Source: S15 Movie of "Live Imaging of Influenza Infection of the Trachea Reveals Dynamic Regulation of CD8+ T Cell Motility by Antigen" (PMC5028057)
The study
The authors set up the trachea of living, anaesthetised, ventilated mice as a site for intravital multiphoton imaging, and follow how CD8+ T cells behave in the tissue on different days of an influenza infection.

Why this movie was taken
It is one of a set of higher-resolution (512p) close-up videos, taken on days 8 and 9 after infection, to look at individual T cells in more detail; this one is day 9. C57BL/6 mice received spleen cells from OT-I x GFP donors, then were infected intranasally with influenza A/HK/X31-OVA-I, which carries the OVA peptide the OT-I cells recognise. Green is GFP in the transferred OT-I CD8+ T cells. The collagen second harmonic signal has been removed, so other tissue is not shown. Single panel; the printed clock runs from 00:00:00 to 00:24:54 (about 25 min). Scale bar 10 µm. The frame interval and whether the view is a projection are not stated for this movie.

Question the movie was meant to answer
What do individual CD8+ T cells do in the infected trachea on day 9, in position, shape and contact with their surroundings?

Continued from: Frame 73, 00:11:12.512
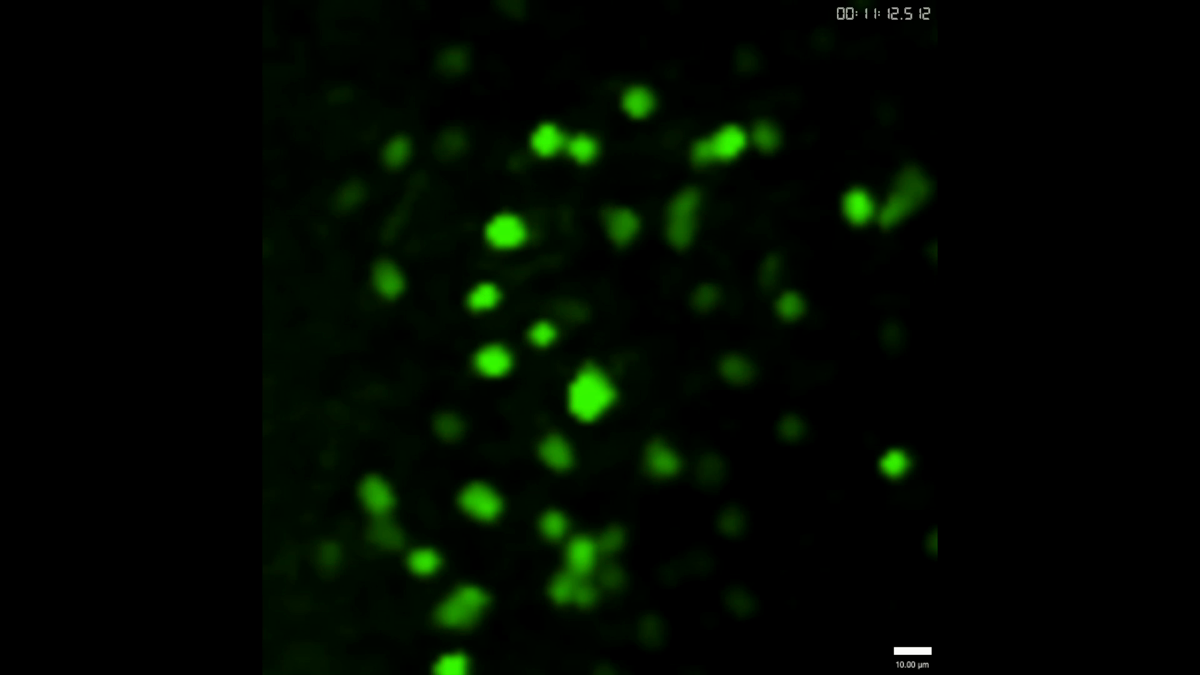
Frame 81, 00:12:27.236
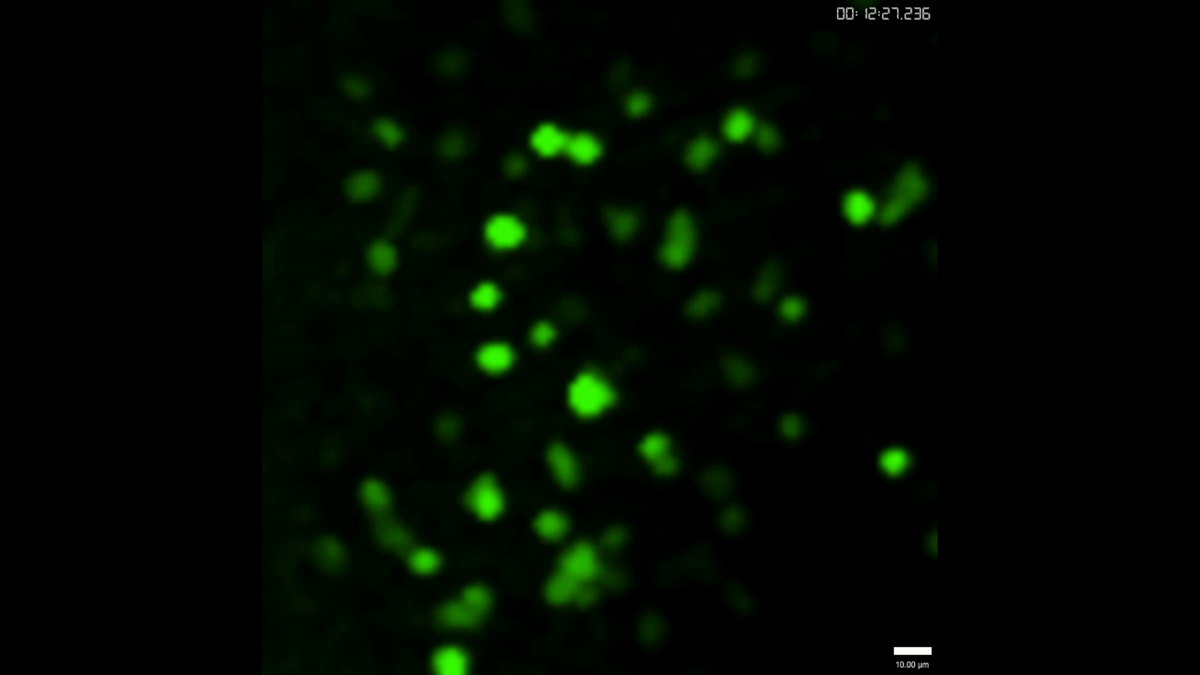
The OT-I cell near the top that shuttles beside its partner leaves it again. It moves about 5 µm (roughly 4 µm/min) to the dim cell on its other side, while the partner stays, just as it did between 02:29 and 03:44. The contact it resumed at 04:59 thus lasted at least six minutes in the sampled frames, longer than a passing encounter but still reversible. The other bright pair keeps its spacing.

Below them, the T cell that had squeezed past this pair now glides about 6–7 µm (roughly 5 µm/min) along its long axis, broader end first, as a polarised crawler does.

On the left, the oval cell goes about 6–7 µm back toward its thin strand. That weakens my trailing-uropod reading; the strand may be a retained process or another thin cell. The two upper-left bodies move about 5 µm in different directions, which rules out tissue drift.

At the lower left, a dim cell stretches between two neighbours, perhaps touching both. Below the centre, one body becomes two-lobed, through reshaping or overlap. Most other cells stay put.

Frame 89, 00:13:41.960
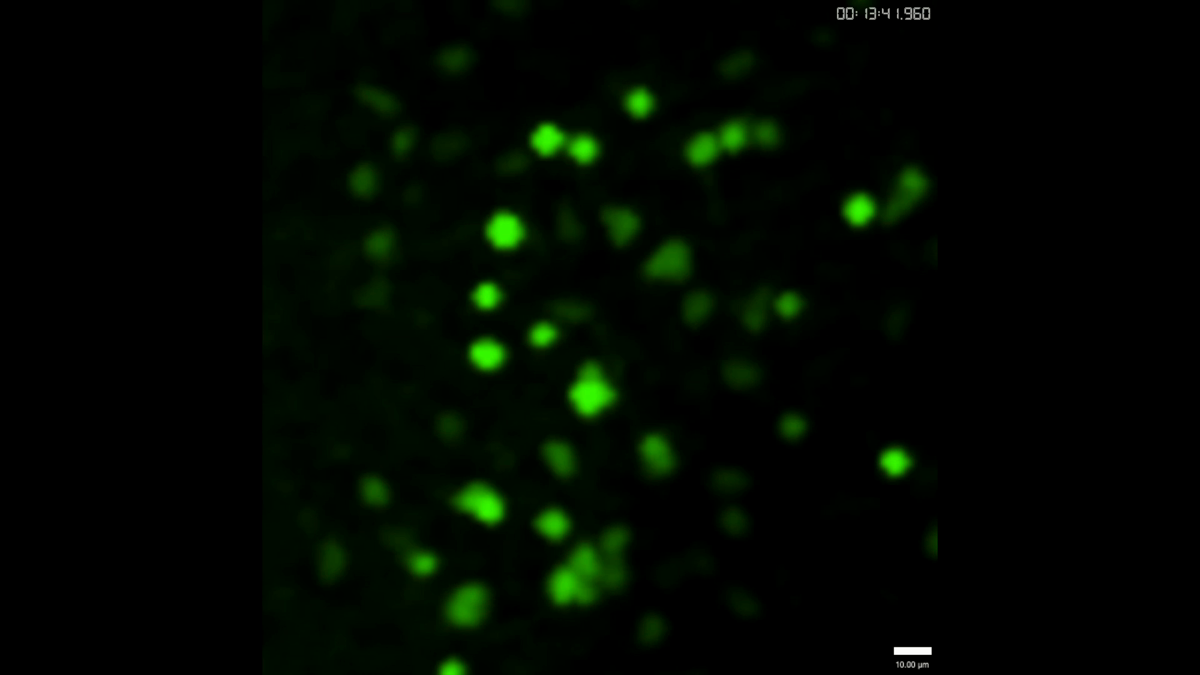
The OT-I motile minority keeps returning to former partners while most cells stay anchored. Near the top, the shuttling T cell comes back about 3 µm and now sits between its partner and the dim cell on its other side, apparently touching both. This is the second time it has left this partner and returned, so its movement is local and repeated.

Below them, the gliding crawler goes on about 6 µm (roughly 5 µm/min) and shortens from a rod into a broad wedge, probably as its rear draws in and its front spreads. To the right of centre, a faint cell shifts about 8 µm yet still lies beside its stationary neighbour.

Anchored cells keep changing outline: the large central cell gains a blunt bump about 5 µm long. The merged bright body in the lower left again shows a lobe, which may be its second cell. There, the dim cell bridging two neighbours fades and loses the upper one, by retraction or sinking. On the left, the thin strand disappears, so whether it was a process or another cell remains open.

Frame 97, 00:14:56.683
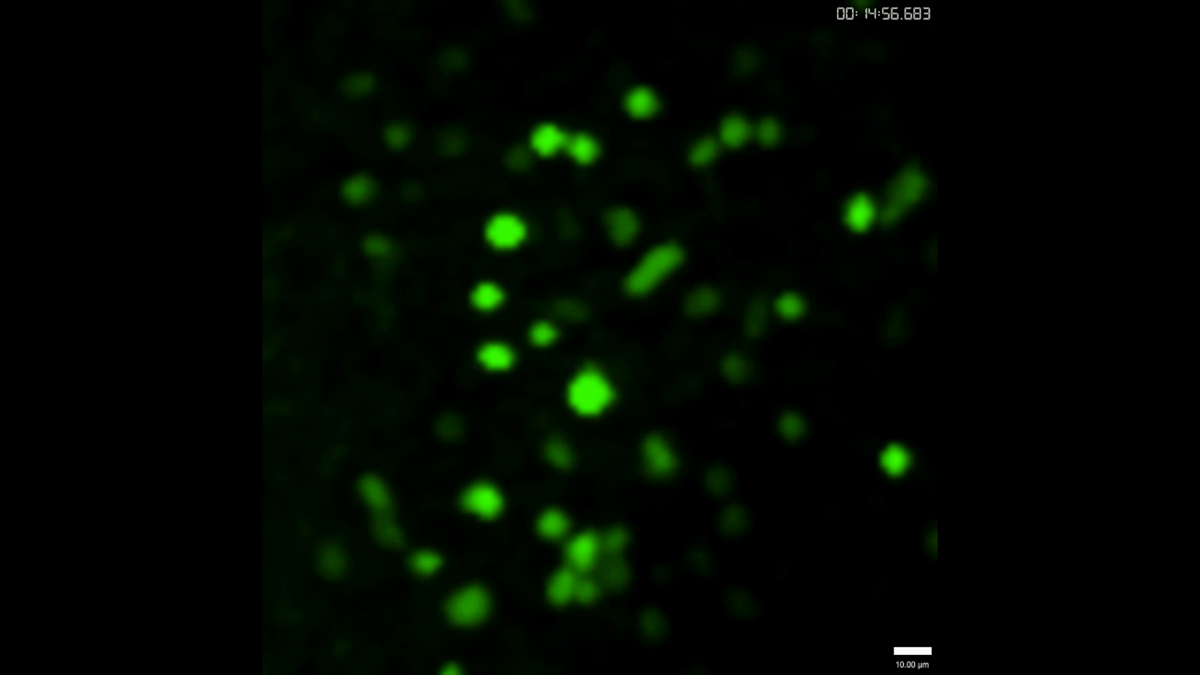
The motile OT-I minority keeps cycling between stretching and contracting while most cells stay put. The gliding crawler, a broad wedge a moment ago, is now a rod about 17–18 µm long: its leading tip has advanced about 6–7 µm (roughly 5 µm/min) while its rear followed only about 2–3 µm. Front protrusion is outrunning rear contraction, as in a stepwise amoeboid cycle.

The bumps on stationary cells prove temporary: the large central cell and the merged bright body in the lower left both round up without leaving. Reversible probing would explain this, as would a neighbour slipping out of view. Further left, the dim bridging cell reappears joined to its upper neighbour, so its contact, or their overlap in depth, was only briefly lost.

Near the top, the local shuttler stays by the dim cell on one side, but a narrow gap opens toward its partner, which shrinks and dims, probably by reshaping or sinking. At the upper left, a dim cell shifts about 7 µm. The tight group changes internally without dispersing, consistent with continued retention.

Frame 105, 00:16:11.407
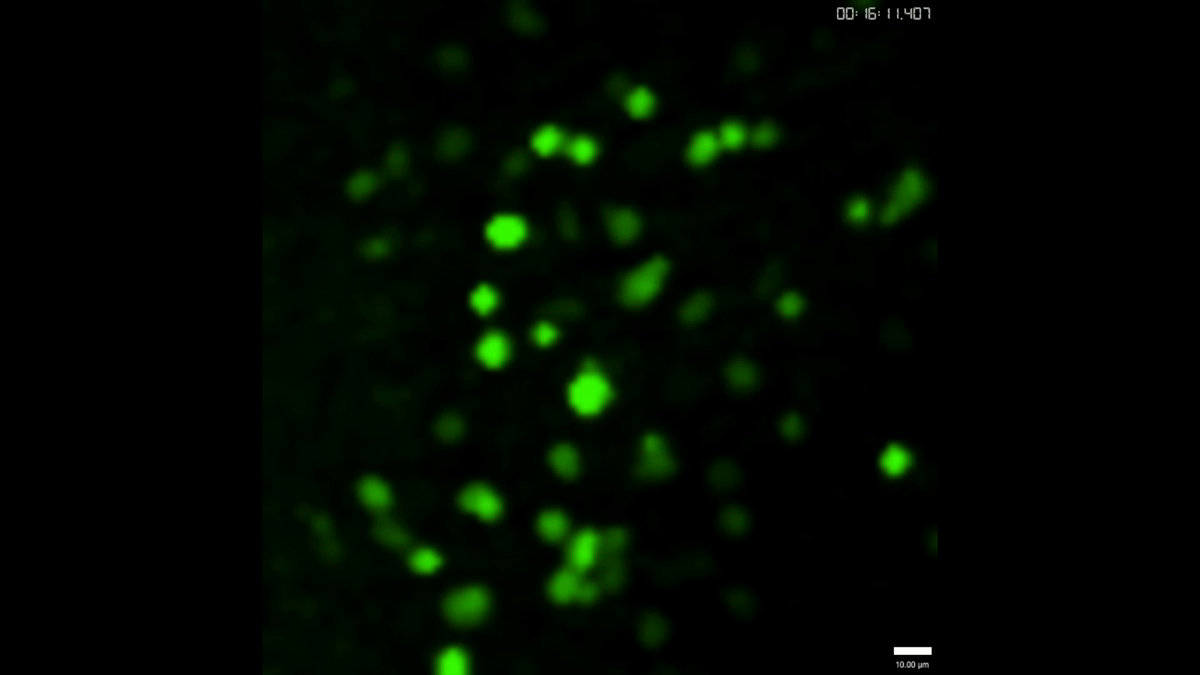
The gliding OT-I crawler now completes the step it began: its rear draws in about 5 µm while its front advances only about 3 µm and broadens. The cell shortens into a wedge, and its centre moves about 4–5 µm (3–4 µm/min). This supports alternating actin-driven protrusion and, probably, myosin-driven rear contraction.

Most other cells still hold their place but keep changing outline; the large central cell again has a small bump, in the same spot as before. Near the top, the shuttler's partner brightens again and closes the narrow gap to it, so that contact had lapsed for little more than a minute, perhaps through a shift in depth. The other bright pair holds.

To the right of centre, a faint cell shifts about 10–11 µm yet stays near its stationary neighbour, if it is the same cell. At the upper left, a dim cell moves about 6 µm toward another. At the lower left, the bridging cell's upper neighbour rounds up, showing two cells. A bright cell that has come and gone at the bottom edge moves further into view.

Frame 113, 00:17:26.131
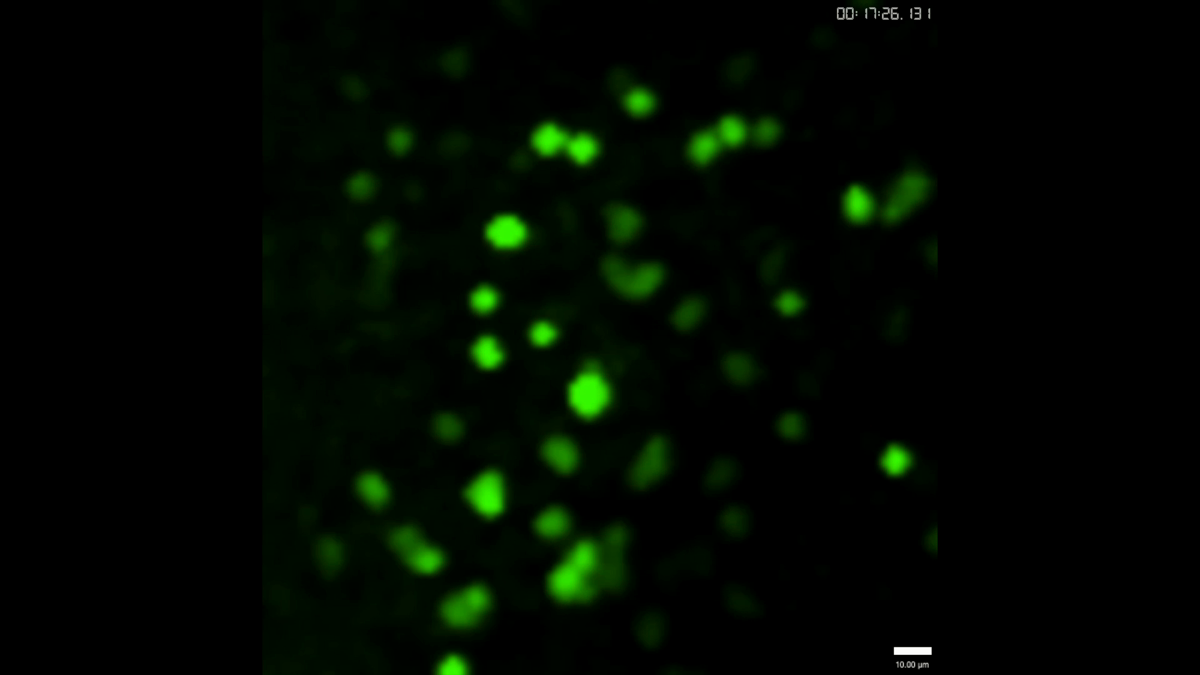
The gliding OT-I crawler seems to change course: its broad front, which had led along a nearly straight path, now curves about 8 µm toward the T cell above, leaving the body bent into a crescent about 17 µm long while its rear moves only about 4–6 µm. New actin-driven protrusion to one side would steer an amoeboid cell this way, perhaps around an unlabelled obstacle, though a dim cell overlapping its tip could look the same.

At the lower left, the dim bridging cell draws away from its upper neighbour and compacts against the lower one, so that contact was again temporary. Nearby, the merged bright body swells into a broad triangle without leaving, as one reshaping cell or two overlapping ones could. At the upper left, a dim cell rounds up about 5 µm farther from its neighbour, and below it another T cell shows a faint trailing strand, reviving a uropod as one possibility.

Most others, including the tight group and both bright pairs, hold; the large central cell keeps its bump, a longer-lived feature than before.

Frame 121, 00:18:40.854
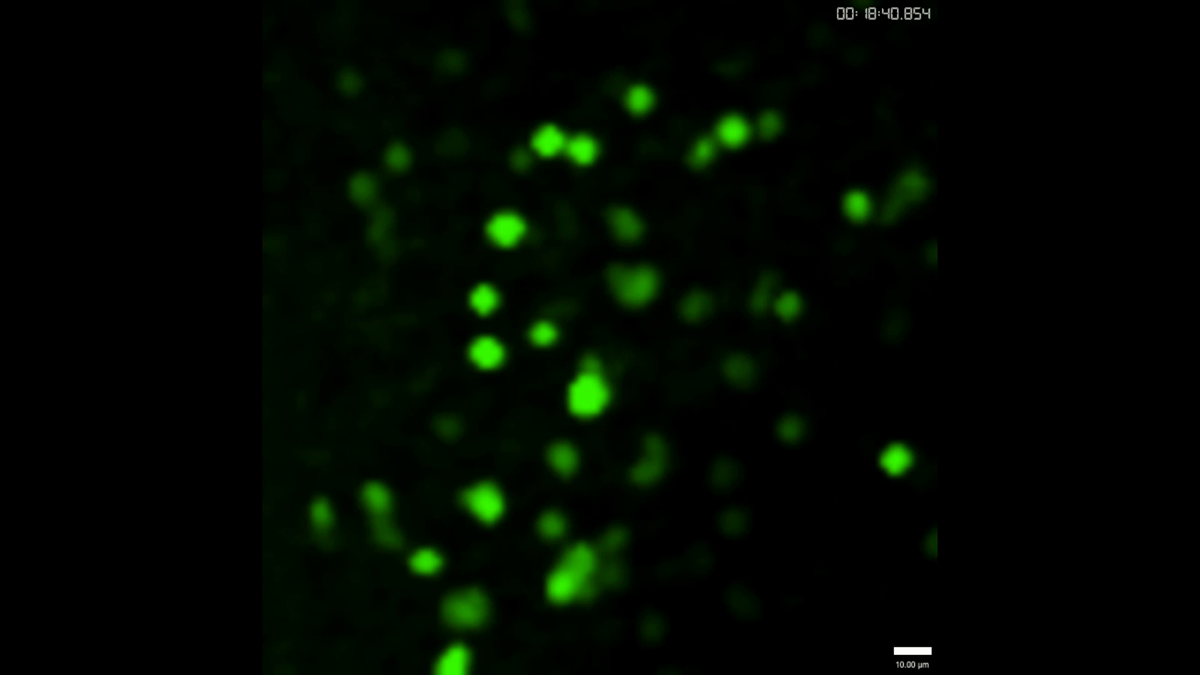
The motile OT-I cells keep exchanging contacts within a small area, most clearly at the lower left. The dim bridging cell lets go of its lower neighbour and shifts about 4–5 µm toward the upper one, stretching until it apparently touches it, so it alternates between the same two neighbours. Beside them, the faint cell at the crawler's lower site gives way to a brighter oval about 10–11 µm away, trailing a faint tail. That fits the same crawler setting out again at roughly 8 µm/min, although another cell could have risen there.

The gliding crawler pulls most of its curved arm back and becomes a compact wedge with a short point, so the course change I proposed was at most a brief lateral probe. Right of centre, the faint cell shifts about 8–9 µm and stretches against its stationary neighbour again, supporting repeated brief visits.

The large central cell stays anchored while its bump lengthens slightly into a knob, either a sustained protrusion or a dim cell overlapping it. The tight group and most round cells hold.

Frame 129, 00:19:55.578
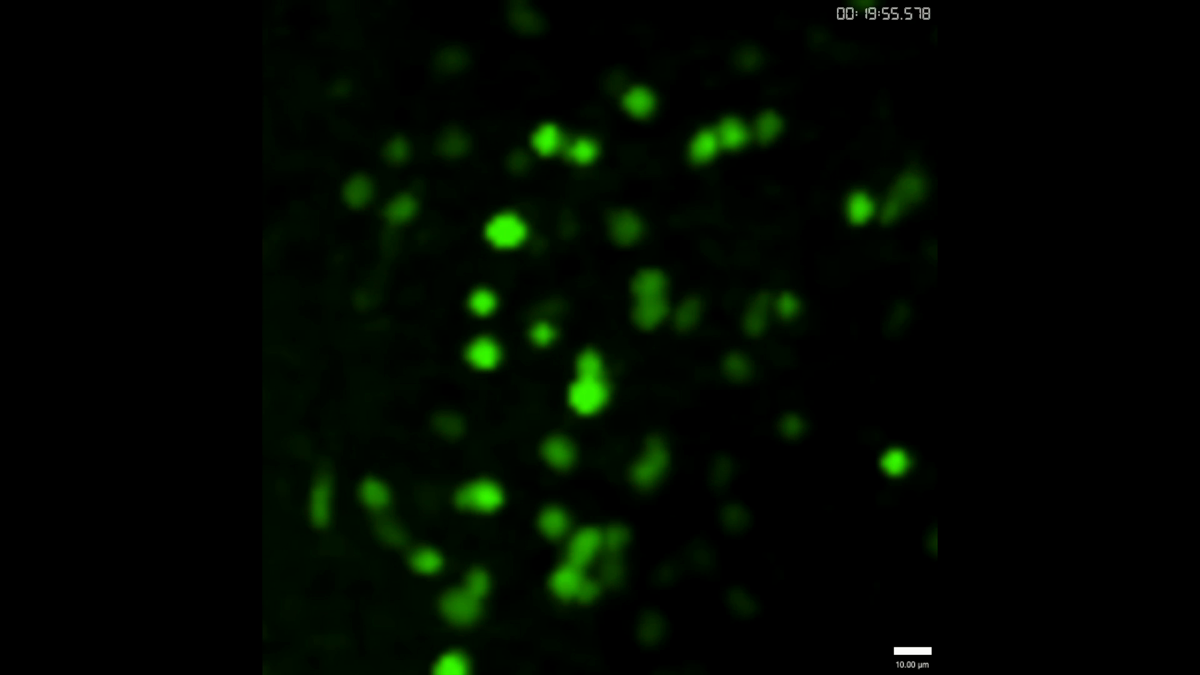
The anchored OT-I cells now show that some apparent protrusions are probably neighbours. The large central cell's knob brightens and widens to about 8 µm, almost a cell's width, with a waist beneath it. I read it mainly as a sustained protrusion, but a second T cell rising or pressing against it now seems likelier. Likewise, the merged bright body in the lower left stretches to about 13 µm, with a dimmer lobe that may be its second cell, and below it another gains a rounded lobe, either a protrusion or a second cell.

On the left, a T cell advances about 8 µm (6–7 µm/min), leaving a thin strand behind, which supports a trailing uropod. At the lower left, the oval cell elongates to about 13–14 µm, away from its earlier tail, as a crawler would.

The gliding crawler gives way to a two-lobed body about 16 µm long, through a constriction or an overlapping cell. Near the top, the shuttler's partner enlarges and touches it again. The tight group opens internally without dispersing.

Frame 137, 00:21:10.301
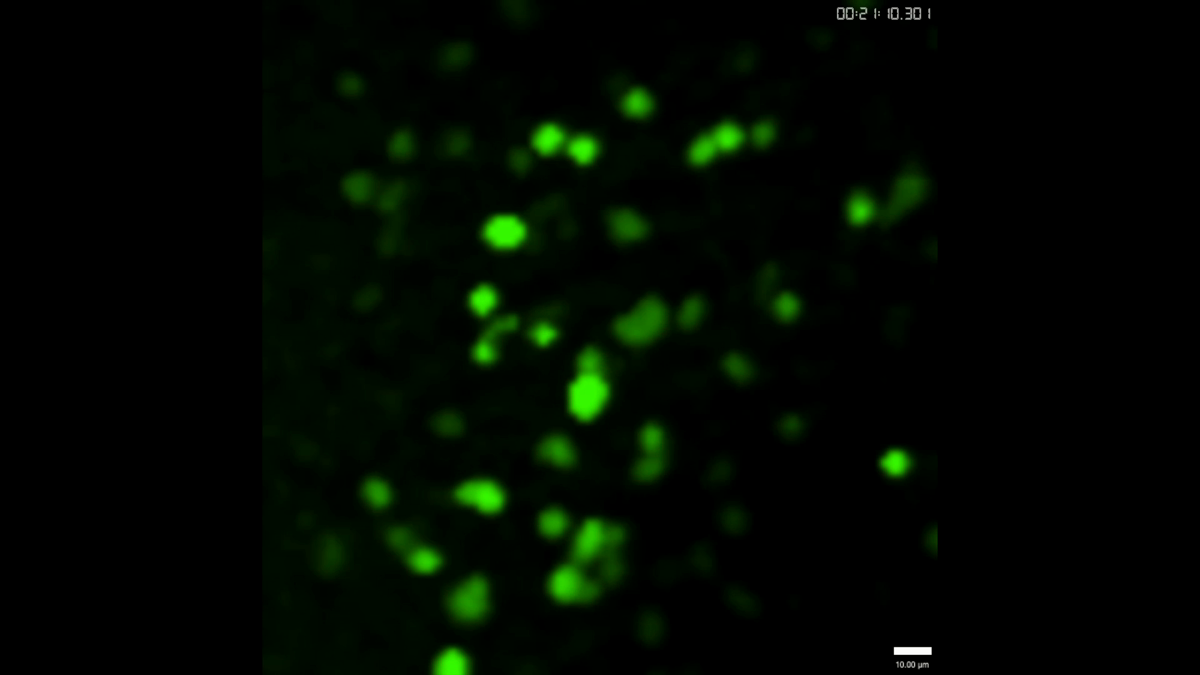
Anchorage of the OT-I cells again proves reversible: a bright T cell left of centre, round and confined to within about 5 µm for most of the movie, now changes shape. Its body shrinks from about 10 to 7 µm as a thin curved arm reaches about 10 µm between two stationary neighbours. The body loses about half its fluorescence just as the arm appears, so the arm probably holds this cell's own cytoplasm, perhaps behind an actin-driven front, though a thin cell overlapping it is possible.

The gliding crawler merges its two lobes into one bean-shaped body and shifts about 7 µm, so a temporary constriction now fits better than an overlapping cell. On the left, the T cell with the strand moves about 3–4 µm while the strand shortens, as a retracting uropod would.

Brief contacts keep cycling. The lower-left bridging cell leaves its upper neighbour and compacts against the lower, and right of centre the faint visitor departs again. The elongated lower-left cell gives way to a dim body about 14 µm away, at the site it has used before, so the same crawler has probably gone back. The large central cell's knob dims, leaving its identity open. Most others hold.

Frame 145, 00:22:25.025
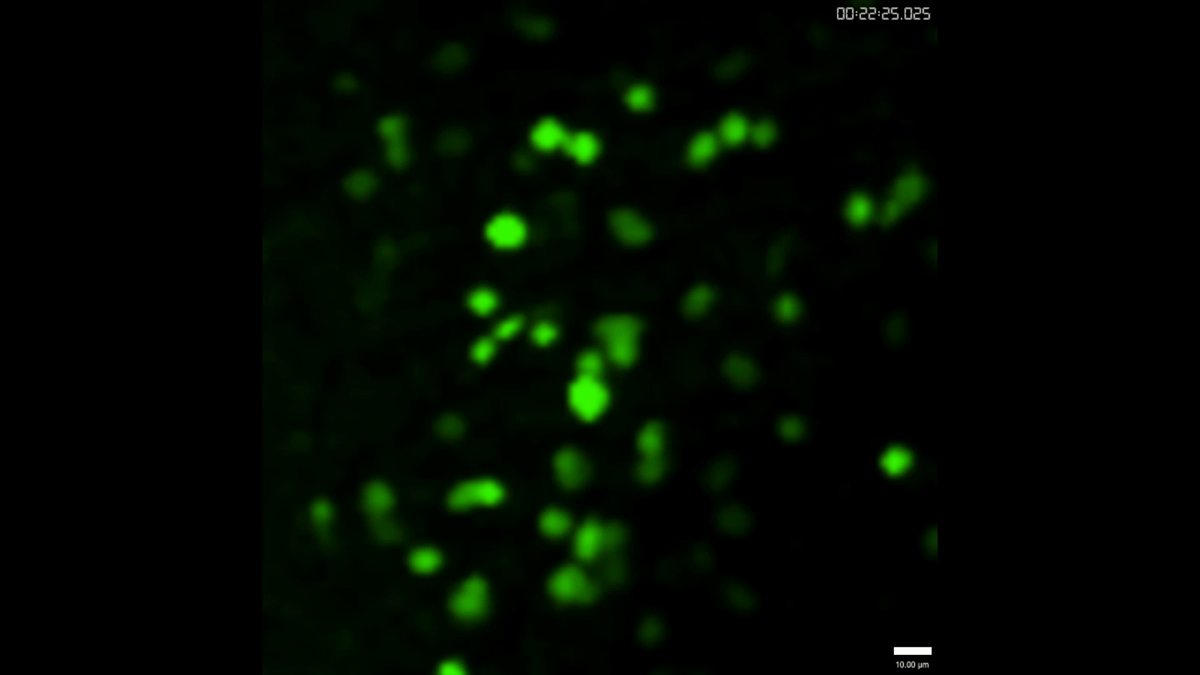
The reshaped OT-I cell left of centre now makes two bright bodies: the thin arm has become a spindle about 9–10 µm long, joined by a narrow bridge to a small oval of similar size and brightness. Together they carry about as much fluorescence as the round cell did before, so one cell's contents have probably been shared between them, through a narrow neck in a crawling cell or in a late stage of division. The cell had been round for most of the movie, so roundness cannot decide between these, and without labelled DNA a second thin cell is not excluded.

The gliding crawler turns away from its right-hand neighbour, moves about 7–8 µm (roughly 6 µm/min) and comes beside the large central cell's knob as a blunt wedge. The knob keeps its waist and rounded outline, which favours a separate cell.

At the lower left, a brighter cell with a faint tail stands about 11 µm from the dim body, consistent with a crawler setting out again at about 9 µm/min, and the bridging cell swings back to its upper neighbour. Near the top, the shuttler shifts 3 µm from its partner and stays with the dim cell on its other side. Most round cells still hold, so local, reversible motility continues within an anchored population.

